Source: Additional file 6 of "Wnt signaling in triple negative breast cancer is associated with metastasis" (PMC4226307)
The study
The authors compare gene expression in breast tumour samples and, in triple negative breast cancer cell lines, test what interfering with the Wnt/β-catenin pathway does to migration, invasion and F-actin organisation.

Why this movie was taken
It is one of a pair of scratch-wound movies of HCC38 cells, a human triple negative breast cancer line. A confluent layer on a fibronectin-coated glass-bottom dish was scratched and filmed live. One condition was treated with sulindac sulfide, described as an attenuator of Wnt/β-catenin signalling, and the other with vehicle; the paper does not say which condition this file shows. Single panel, greyscale, described as bright-field, with no fluorescent marker mentioned; 10× objective, 37 °C stage with humidified CO2. One image every 10 min; the printed clock, in seconds, runs from about 4 s to 85,230 s (about 23.7 h). No scale bar. The label Z = 35.40 is printed on the frames.

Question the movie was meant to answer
How do HCC38 cells bordering a scratch on fibronectin move over about a day, in the presence or absence of sulindac sulfide?

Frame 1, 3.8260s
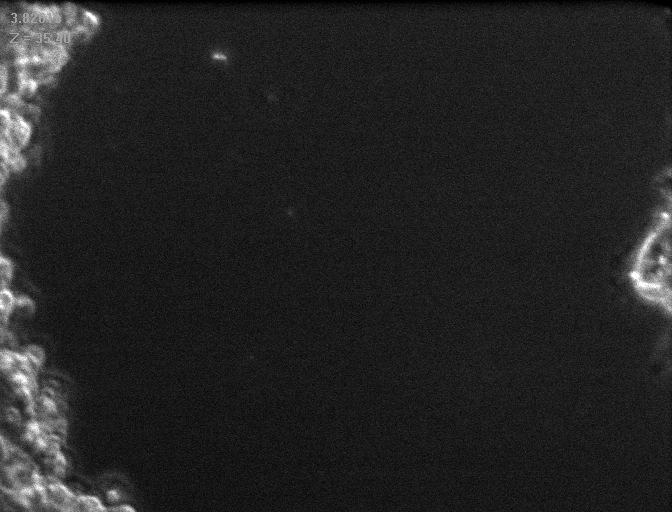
HCC38 cells, a human triple negative breast cancer line, have just lost part of their confluent layer to a scratch, leaving border cells facing open, fibronectin-coated glass. Cells of this kind normally crawl by polymerising actin into lamellipodia at the free edge, gripping fibronectin through integrin adhesions, and pulling the rear forward with actomyosin, while cell-cell junctions decide whether they advance as a sheet or singly. Wnt signalling could influence this through β-catenin-dependent transcription, and the experiment asks whether sulindac sulfide, described as attenuating that pathway, alters the movement. Which condition this file shows is unknown.

At this moment the cells have not begun to close the gap. The main margin is ragged, with tightly packed, rounded, highly refractile cells, some apparently piled up, as expected where a layer has been torn and its edge cells have lost attachments and recoiled. No broad lamellipodia are evident, although thin ones could escape detection in this contrast. The opposite margin shows only a small, angular cluster with a bright border, probably a thick or partly lifted edge of the layer. The few specks between them are probably debris, so essentially no cells occupy the wound yet.

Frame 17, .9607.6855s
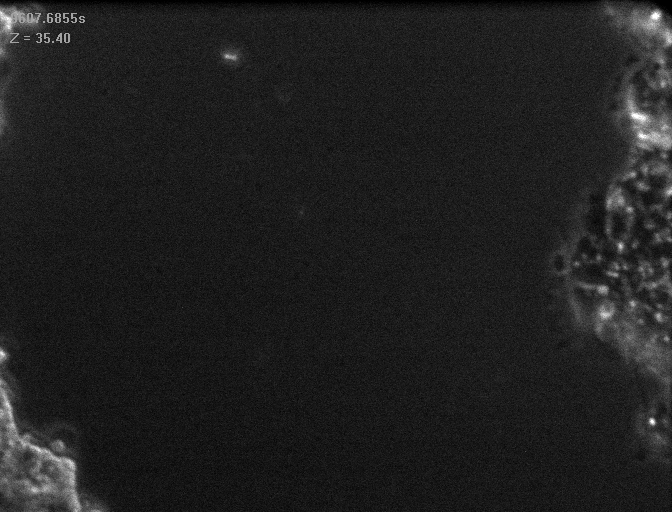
The two sides of the wound behave oppositely over these 2.7 h: one margin spreads onto the fibronectin while the other retracts. The marks on the glass shift only slightly, and in the direction opposite to both movements, so stage drift explains neither.

The torn, crowded margin withdraws fastest in the first half hour, when its middle portion leaves view, then creeps back more slowly. Its remaining cells merge into a smoother-edged mass, probably because actomyosin tension, still transmitted through cell-cell junctions, pulls poorly anchored cells back.

The opposite cluster advances steadily and cohesively. Its thick, bright rim first rounds out, then dims into a thin, faint border as its granular interior broadens, consistent with flattening behind a lamella, probably driven by actin polymerisation and new integrin adhesions. A second group enters later and joins it, so the cluster I called a probably lifted edge was the attached tip of a larger advancing front. No cells detach singly.

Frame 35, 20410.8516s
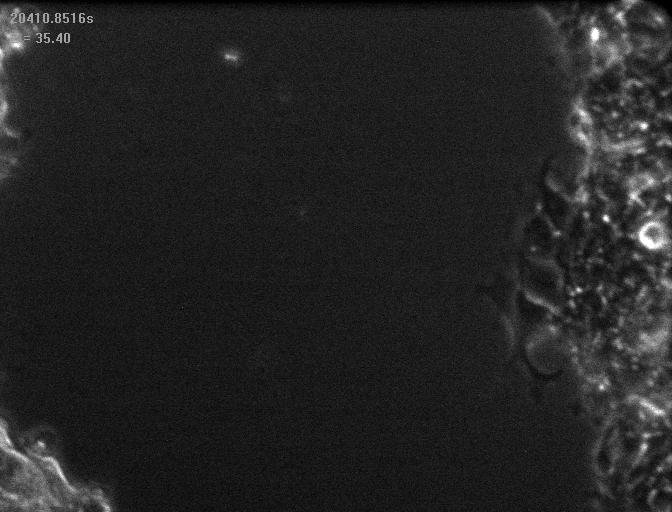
The advancing margin has become a continuous front, moving somewhat faster after the first hour, while debris on the glass stays put. The neighbouring rounded group first stands out with a thick, bright rim, then broadens against the main group, filling most of the notch between them; further cells close the gap on the other flank. Spreading and renewed contact probably let the groups share traction.

The front-row cells flatten enough for individual outlines to appear. They remain in contact behind a faint border, probably lamellae gripping fibronectin, with changing small protrusions. Rows behind follow, carrying forward a bright ring-shaped body, perhaps a rounded cell or a vacuole. This is still collective movement; growth or pushing from the crowded interior could contribute.

The opposite margin no longer simply retracts: its upper part re-enters the wound from about halfway through, and the base of the remaining mass extends slightly, although its shoulder still withdraws. Its recoil was therefore partly reversible, probably as reattached cells regain traction.

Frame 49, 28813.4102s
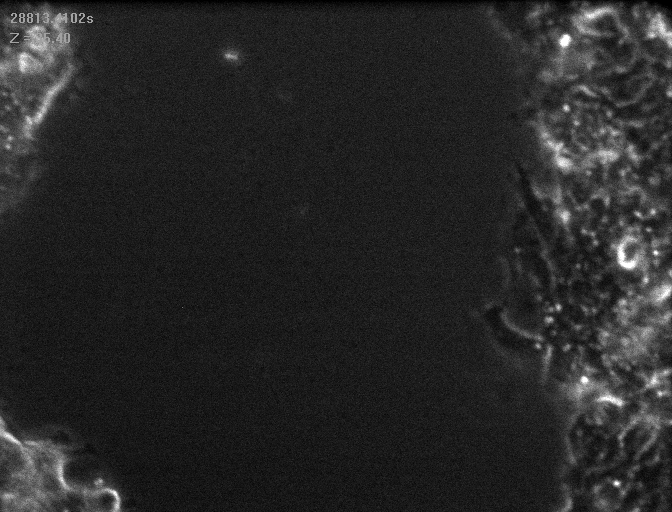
Both margins now close the wound, and the lead has switched: the formerly retracting side re-enters fastest, gaining speed after the first hour or so. Its upper part returns as a broad, granular sheet with a straight, bright edge, perhaps thick or drawn taut by actomyosin, and a fainter border beside it that may be a flatter lamella. Lower down, the margin barely advances; it becomes notched, with a rounded lobe at its tip, so traction there probably remains patchy.

On the other side, the protruding lobe nearly stalls while its flanks and the rows behind move forward, straightening the front. The rounded lower bulge disappears early, then front cells lose their separate outlines and some lengthen along the margin. Weaker protrusion, tension along the edge or pressure from cells behind could explain this; contrast alone cannot separate them. No cell breaks away.

The ring-shaped body persists undivided, making a mitotic cell unlikely.

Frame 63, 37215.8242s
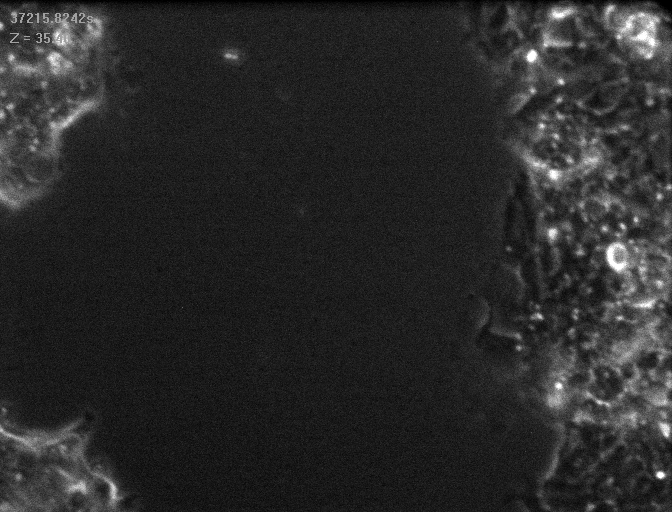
Both margins keep closing the wound as cohesive sheets, but unevenly: traction is probably strong in some stretches and restrained by tension in others. The upper returning sheet advances at a steady rate through the interval. The fainter border I called a possible lamella has filled with granular cytoplasm, supporting the idea that a thin extension spread first and cell bodies followed. Its straight, bright edge now forms the recess between two lobes, perhaps held back by actomyosin.

Lower on that side there is little net advance. The rounded tip lobe merges into its neighbours, and the margin becomes an arc ending in a small point, suggesting contractile tension between anchored cells.

Opposite, the flanks advance while the protruding lobe again barely gains ground, straightening the front further. Its edge cells remodel late, when outlines sharpen and a small curved protrusion, perhaps a ruffle, appears. Rows behind still follow. The ring-shaped body changes shape but stays undivided, and no cell escapes.

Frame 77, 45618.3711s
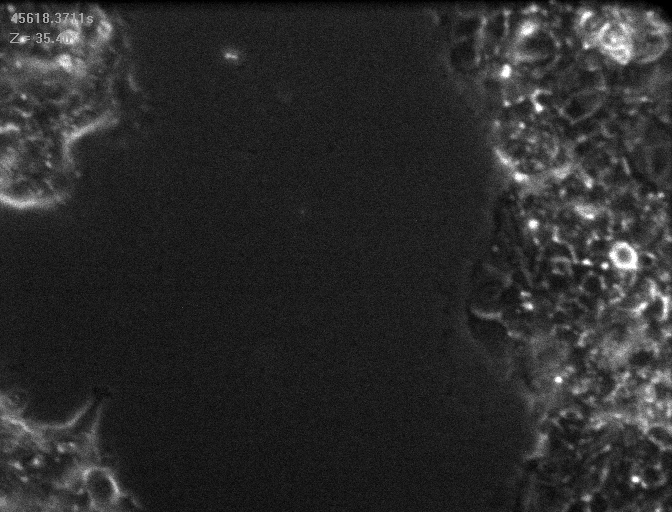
Both margins keep closing the wound as cohesive sheets. On the straighter margin, the upper flank now outpaces the central lobe, and its granular front-row group and the bright granule behind it move forward steadily, suggesting sustained traction. A pointed flap beside this group projects briefly, then disappears into a smooth border. The possible ruffle on the lobe is also short-lived. Below it a faint border, probably a thin lamella, spreads across the notch before cell bodies fill it.

Opposite, the upper sheet gains ground and its lower lobe widens, but the bright recess moves with them without opening, consistent with a tensed edge. Lower down, the small point lengthens into a spike between deeper concave arcs, probably an anchored protrusion pulled taut by actomyosin.

The ring-shaped body inches forward, then slips back while its neighbours advance. It is therefore no longer simply carried by the sheet, which favours a loosely attached rounded cell over a vacuole. No cell leaves either sheet.

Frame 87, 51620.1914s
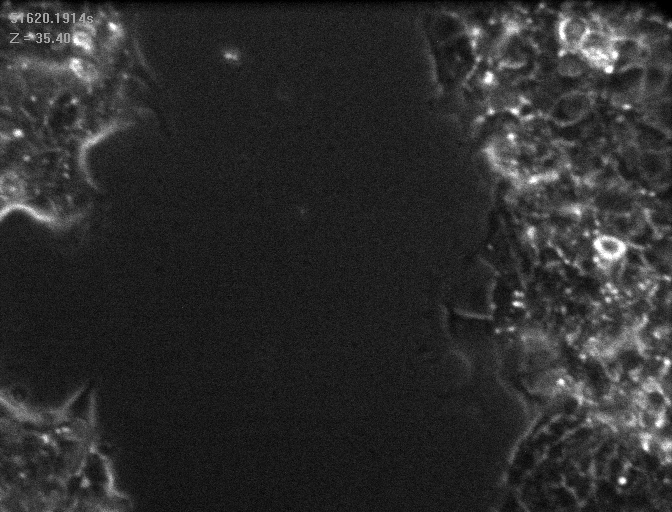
The stalled central lobe on the straighter margin regains protrusion: its border advances steadily while the paired granules behind follow only part of the way. The front cells are therefore spreading a broad, flat lamella, probably by actin polymerisation on fibronectin, with cell bodies lagging. Thin curved borders within and below it suggest overlapping lamellar sheets. Both flanks also advance, the lower one mostly in the second half behind a smooth, bright edge, yet the notch beside it persists.

Opposite, the upper sheet keeps extending behind faint, thin borders. Its bright recess lengthens into an arc and its lower edge bends inward, consistent with tension between advancing, anchored points. The lower sheet gains no clear ground: its spike's tip reaches into the wound, then withdraws and forks, indicating reversible anchorage.

The ring-shaped body jitters back and forth before a small net advance and becomes oval, still fitting a loosely attached cell. No cell leaves either sheet.

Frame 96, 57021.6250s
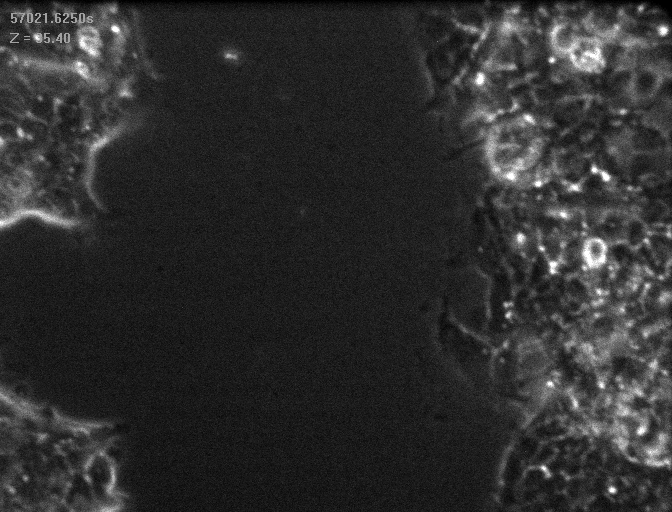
A compact granular group at the front of the straighter margin's upper flank, the one that led earlier, stops leading and tightens into a rounder mass. In the first half hour a pale lobe, probably a bleb or ruffle, swells and sinks beside it, while the group pushes a pointed protrusion into the wound. The point then withdraws, leaving thin lines on the glass that fit retraction fibres, and in the last 10 to 20 min a crisp circular outline appears. This outline is nearly three times as wide as the ring-shaped body or the rounded cells of the torn margin, so one ordinary cell rounding for mitosis is unlikely despite a faint bar inside. Contraction of several joined cells, or of one very large cell, fits better.

Below, the central lobe's border gains little while a thin lamella spreads obliquely across the notch, and the lower flank creeps forward. The ring-shaped body lags, then jumps woundward late, again suggesting loose attachment.

Opposite, the upper sheet advances modestly and its wavy lower edge smooths. The lower sheet's forked spike collapses early, and a new point later forms nearer the wound, ending a straighter, bright edge. Anchorage there is probably lost and rebuilt under tension. No cell leaves either sheet.

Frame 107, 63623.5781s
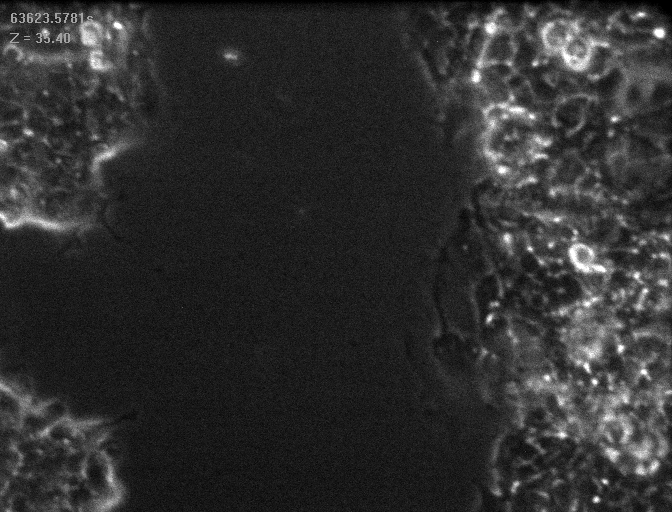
The tightened group on the straighter margin's upper flank stays compact over this 1.8 h and holds that stretch of the front nearly still. Its circular outline turns angular and granular, the faint bar is lost, and no furrow or pair of rounded daughters appears, again giving no support for mitosis. A pale, smooth lobe swells on its wound side within the first 40 min, in much the same place as the earlier one, then flattens and merges into a faint border. This could be a large bleb, pushed out by actomyosin contraction, or a thin spreading protrusion; its return suggests repeated protrusion without lasting adhesion.

Below, the central lobe's overlapping borders rearrange, and late on a thin lamella extends across the notch with granular cell bodies following. The ring-shaped body now moves woundward about as far as nearby granules, so it is being carried with the sheet again.

Opposite, the upper sheet's bright recess holds, then shortens late as its lower part fills and fine projections appear, suggesting local protrusion overcame edge tension. The lower sheet's edge becomes scalloped and its point re-forms, with little net advance. No cell leaves either sheet.

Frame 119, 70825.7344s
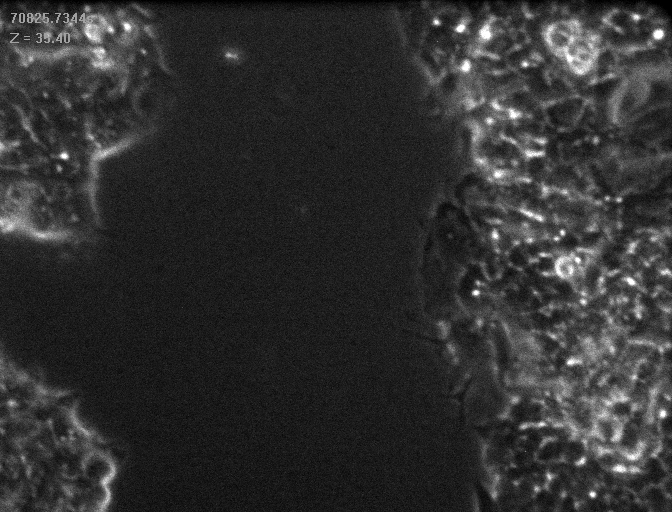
The rounded group on the straighter margin's upper flank loosens only partly. From about midway its outline opens on the side away from the wound and gives way there to bright streaks running toward the wound, while a bright arc persists in front and the border below it moves forward. No division is seen. Tension within the group is probably being redirected along the sheet as traction returns, rather than simply released.

Below, lamellae fill much of the notch. About midway, pale, curved bulges, probably ruffles or blebs, appear at the front; within the next 40 min the edge pulls back to a granular border, leaving thin dark lines that fit retraction fibres. Adhesion there is therefore tentative, while the central lobe and lower flank still gain ground. The ring-shaped body moves woundward and dims late, perhaps flattening or changing focus.

Opposite, the upper sheet's fine projections vanish and a straight, bright edge forms below its sharp recess, suggesting restored tension. The lower sheet loses its point and retreats slightly at its tip, yet its upper side spreads toward the upper sheet, narrowing the gap between them. No cell leaves either sheet.

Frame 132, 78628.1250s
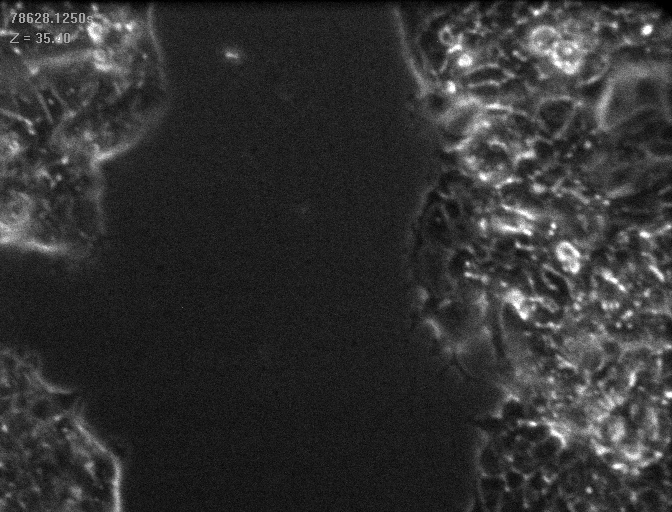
The upper flank of the straighter margin resumes its advance. The rounded granular group moves into the wound with its neighbours without flattening: its outline closes again about midway, as a pale lobe once more swells and sinks beside it, and a pale curved border then spreads ahead of its granular body. Its halt was therefore temporary, probably a loss of adhesion or rise in contractility, and it now travels as a compact unit. Cells behind follow, including a broad one with a bright curved edge. The ring-shaped body instead shifts along the margin and elongates without net gain, again suggesting weak coupling to the sheet.

At the notch, an arch-shaped fold, probably a ruffle, appears about 40 min in and is gone after a further hour or so. The border that had pulled back nevertheless gains ground, so protrusion now exceeds retraction there.

Opposite, the upper sheet hardly moves at its recess but fills in below. The lower sheet's scalloped tip becomes a straight, bright edge and advances slightly, while a concave arc ending in a new point forms above it, consistent with tension between anchored cells. No cell leaves either sheet.

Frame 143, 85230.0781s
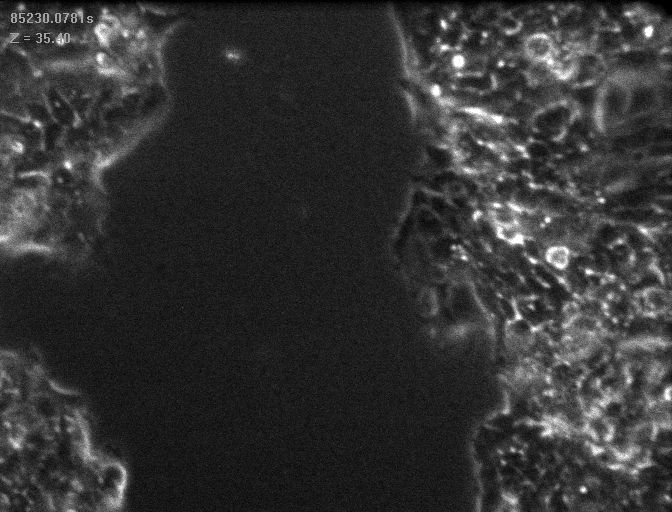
The wound is still open after almost a day, as both sheets advance slowly and protrusion is still partly undone by retraction. On the straighter margin the central lobe and the recess just above it gain most ground. The lobe's border becomes an angular point, clearest in the second half, with dark, branching lines behind that may be lamellar folds or cell borders. In the recess the rounded granular group keeps moving woundward and late on loses its circular outline among bright streaks running toward the wound, which suggest cells stretched under traction; the upper flank beyond gains only slightly. In the notch, the pale ruffle-like edge withdraws late, leaving a concave border behind a faint remnant, so protrusion did not keep its lead there. The ring-shaped body rounds up and edges woundward, still undivided.

Opposite, the upper sheet gains little and keeps its recess. The lower sheet's straight edge caves in while its tip becomes a rounded, bright-rimmed lobe, probably a contracting or weakly attached cell between anchors.

No cell leaves either sheet. Movement stayed collective throughout, but its speed alone cannot identify the treatment.

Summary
HCC38 border cells close the scratch as cohesive sheets, probably by actin-driven protrusion and integrin grip on fibronectin, opposed by actomyosin tension and carried between cells by their junctions. Over the first 2.7 h the torn, crowded margin recoils while the opposite cluster flattens and advances, becoming a continuous front by 5.7 h. The recoiled side's upper part then re-enters as a broad sheet and leads until about 8 h. Its lower part extends and withdraws points and ends with almost no net gain at its tip.

The opposite front's central lobe covers more ground in the first 8 h than in the next 15.7 h, nearly stalling from about 6 to 12.7 h while its flanks catch up. It then advances again behind thin lamellae, some of which fold back or retract. A compact granular group in this front stops leading and tightens into a circular outline at about 15.8 h; it then moves forward again, still rounded, losing its outline only in the last hour. At 23.7 h the wound remains open, though where the upper sheets face each other the gap is about half its 8 h width.

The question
The movie answers this partly. HCC38 cells beside the scratch move collectively, slowly and unevenly: the frames at 28,813, 51,620, 63,623 and 85,230 s show both sheets narrowing the gap without closing it, and I saw no cell leave either sheet. Comparing 3.8 with 28,813 s shows spreading on one side and retraction with partial return on the other.

The movie alone cannot show what sulindac sulfide does, because the condition is not stated. The paired movie closes far less: between about 6.5 and 20.8 h its gap narrows by about a tenth, while the upper gap here halves, and its margins stay compact with few broad lamellae. In other work sulindac sulfide reduced lamellipodia of HCC38 cells on fibronectin and slowed wound entry of MDA-MB231 cells (PMC5190013). If that holds here, this file is more likely the vehicle condition, but one wound per condition, different scratch damage and no scale bar leave this a guess. The contrast does not reveal F-actin or β-catenin activity.

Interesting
1. The margins of one wound behave differently: one spreads at once, while the other recoils and returns only in part. In the paired movie both margins advance from the start by similar amounts, so the recoil is not a general response. Scratch damage or lost fibronectin may set early migration as strongly as treatment. The asymmetry is clear; its cause is uncertain. Compare barrier-made gaps with scratches and stain the fibronectin.

2. Bright, straight or concave edges persist between advancing points, and spikes form, fork and collapse. This could mean actomyosin cables strung between unstable adhesions; in other epithelia, cables or protrusions close gaps depending on where matrix is present (PMC4309897). I am moderately confident of tension, less so of cables, since a thick edge also looks bright. Image F-actin, myosin and paxillin, cut the edge with a laser, or inhibit myosin with blebbistatin.

3. A round granular group, nearly three times as wide as a rounded cell, halts and sharpens its outline while pale lobes swell and sink beside it, then advances without visible division. It could be several cells contracting together or one giant, perhaps multinucleate, cell; I favour the first, with low confidence. Nuclear and membrane labels would count its cells and show any mitosis; a RhoA reporter would test contraction.

